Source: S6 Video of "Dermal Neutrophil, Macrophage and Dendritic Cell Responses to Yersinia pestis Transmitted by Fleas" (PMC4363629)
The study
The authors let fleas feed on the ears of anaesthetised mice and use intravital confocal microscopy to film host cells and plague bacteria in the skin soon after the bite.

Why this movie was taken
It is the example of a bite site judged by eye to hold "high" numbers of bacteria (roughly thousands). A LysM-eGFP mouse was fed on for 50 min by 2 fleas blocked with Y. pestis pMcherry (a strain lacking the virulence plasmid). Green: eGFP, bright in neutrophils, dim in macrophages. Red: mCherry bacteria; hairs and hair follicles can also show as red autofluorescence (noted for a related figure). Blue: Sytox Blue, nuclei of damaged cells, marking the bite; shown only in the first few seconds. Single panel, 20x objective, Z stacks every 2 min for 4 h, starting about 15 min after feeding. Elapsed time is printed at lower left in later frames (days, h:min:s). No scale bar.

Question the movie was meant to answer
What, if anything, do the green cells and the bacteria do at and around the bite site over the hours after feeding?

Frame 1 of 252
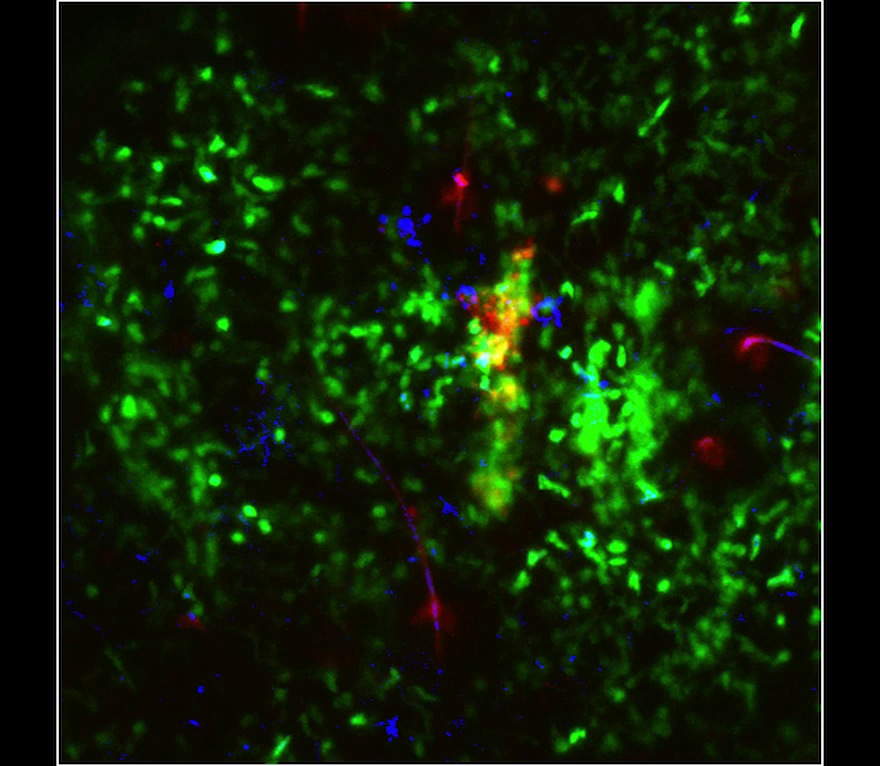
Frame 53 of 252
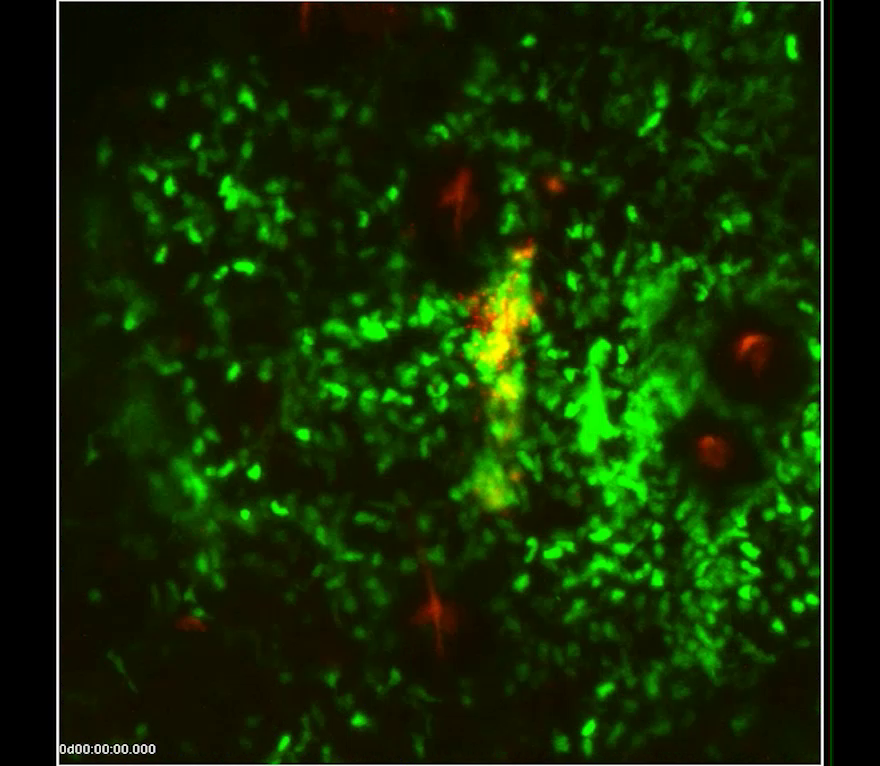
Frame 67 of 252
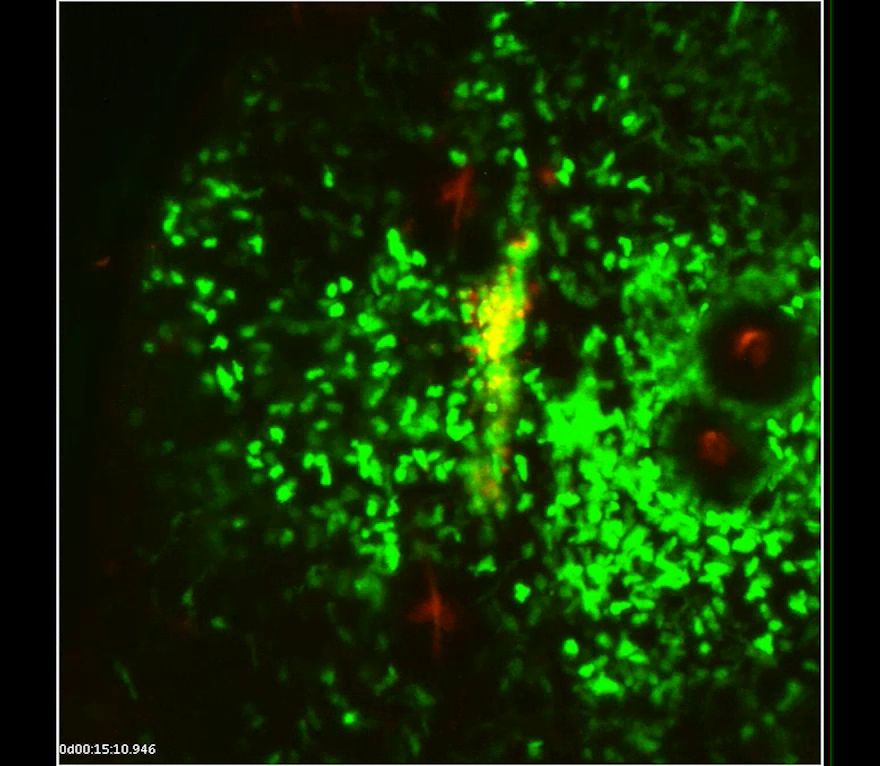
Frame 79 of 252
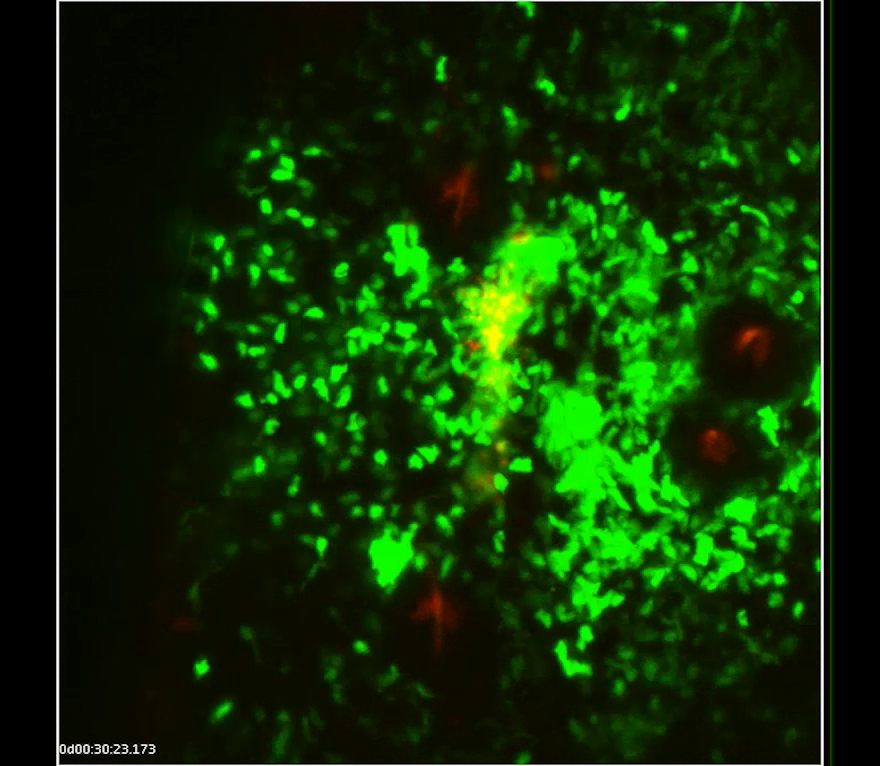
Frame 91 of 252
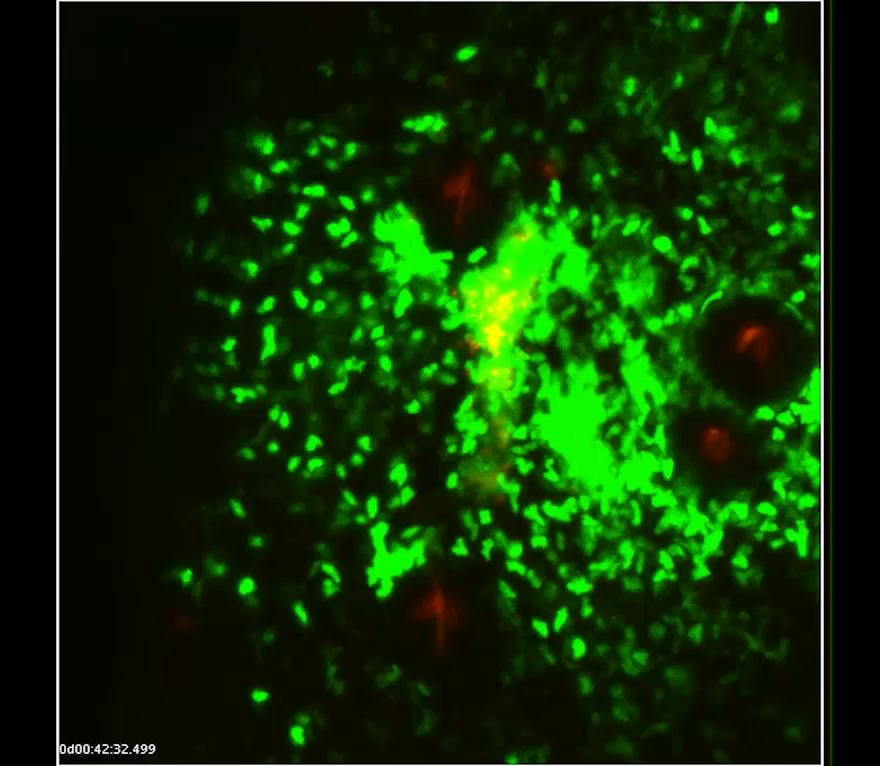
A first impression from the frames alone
The upper-hair swarm forms where Sytox Blue marked damaged nuclei, while another labelled patch gets no swarm. Frames: the opening still shows a compact Sytox patch beside the upper hair, away from the deposit. A neutrophil clump tightens at about that place by 24 to 30 min and remains, with changes in shape, to 225 min with no obvious mCherry. A more diffuse Sytox patch further out, on the side of the deposit away from the main swarm, gains no lasting clump. The notes linked this clump to the hair, not to the earlier damage label. Inference: density, depth or type of cell death, rather than damage alone, may decide which lesions hold a swarm.

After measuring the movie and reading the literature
Damage label overlies one neutrophil clump, depth doubtful
Near a plague-flea bite, one of several patches of damaged cells lies over a lasting neutrophil clump in the flattened view, but the paper's own picture of the same site lacks that patch, so it was probably at another depth and need not have caused the clump.

The first reader saw a neutrophil clump settle where Sytox Blue had marked damaged nuclei beside the upper hair, while a diffuse patch further out drew none. In the flattened view this is right; the step from overlap to cause is weak.

The strongest evidence against comes from the paper. Fig 4 shows this experiment at 0 h with the same green cells, follicles and diffuse patch, yet the compact patch and the hair shafts are missing. The shafts also fade between the opening still and the time series. I infer that the still includes superficial slices, and that the compact patch lies in them. The reader named a different depth as a refuter; without z data it is likely, not proven.

In x-y the match is close. The clump appears by about 10 min, exceeds 3500 px by 43 min and is still over 2200 px late on. Its dwell peak lies 4 px from the Sytox centroid. But it nucleates 24-32 px away, and a second clump by the lower hair forms over almost no label. Away from the main swarm only 1 of 9 patches carries a clump.

In the five other LysM-eGFP movies, 2 of 38 patches hold a clump, in S1 and S5; with this movie 5 of 49. So label alone is not sufficient. Whether size matters is mixed: pooled rank correlation is 0.41 (p 0.004), no single movie is significant, and 1 of the 6 largest patches holds a clump. Density, depth and type of death as deciding factors remain untested. The diffuse patch, made of fine specks, may not be equivalent damage.

A faint stationary red smear sits in the compact patch. It is not Sytox bleed-through, but the patch's red excess is within the range of no-transmission patches in S2, so I do not call it bacteria.

My reading, at about 45%, is a superficial puncture with an ordinary satellite swarm beneath it near the deposit; chance spill-over held at a follicle edge is nearly as good. The paper already reports uneven recruitment to marked bites and no correlation with Sytox amount. Swarms on necrotic tissue, and variable swarming after like wounds, are published. What is left is a patch count and a caution: the opening still and the time series should not be overlaid as if they shared a depth.

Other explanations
1. Coincidence: spill-over of the main swarm held at a follicle edge, about 35%. For: patch probably at another depth; both satellite clumps, labelled and unlabelled, lie about 65-80 px from a follicle centre; one hit in 9, picked after seeing it. Against: the clump forms apart from the main swarm; 0.6% off-swarm chance per disc, or roughly 5% over nine patches; the right-hand follicles hold only sparse rings. The mask-shift p of 0.003 in a check is carried by this one patch.
2. A few bacteria at the spot drive it, about 10%. For: stationary red smear, not bleed-through. Against: faint, patch excess within the no-transmission range of S2; autofluorescence or debris fits as well.
3. Dermal cell death at the same depth as the clump, as the reader assumed, about 10%. Against: Fig 4.
Separate question: the diffuse patch may be fragments and not lysed cells, about 50%; but it is present in Fig 4, so it is probably within the imaged depth.

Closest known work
Nearest: PMC4363629 (source, opened). Same assay; reports unequal recruitment to Sytox-marked bites in one field and no correlation with Sytox amount. Left as new: only per-patch counts (5 of 49) and the depth mismatch between movie still and Fig 4.
PMC7372224 (opened at passages): zebrafish neutrophils cluster on contact with propidium iodide-positive necrotic tissue; laser wounds, not bites.
PMC8298094 (opened at passages): tail wounds give transient (14%), persistent (50%) or no swarms (36%), some dissolving and re-forming; zebrafish.
PMC7660907 (opened at passages): neutrophils swarm at presumed vascular damage in sand fly bites in mouse skin; other vector and parasite.
PMC8648768 (opened): commentary citing Uderhardt 2019 (macrophage cloaking) and Kienle 2021. These and Lammermann 2013 were not opened and are leads only.

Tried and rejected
Lateral drift: rejected. Diffuse patch out of focus: rejected for most of the movie, bright cells pass; left-edge patches dropped. Held and duplicated frames: the first 52 frames are one still; distinct frames used. Size or compactness as predictor: not rejected, mixed (pooled rho 0.41; within movies not significant; 1 of 6 largest patches with a clump). Red smear as bleed-through: rejected. Red smear as bacteria: not shown. Same depth for patch and clump: the only check available, Fig 4, came out against it.

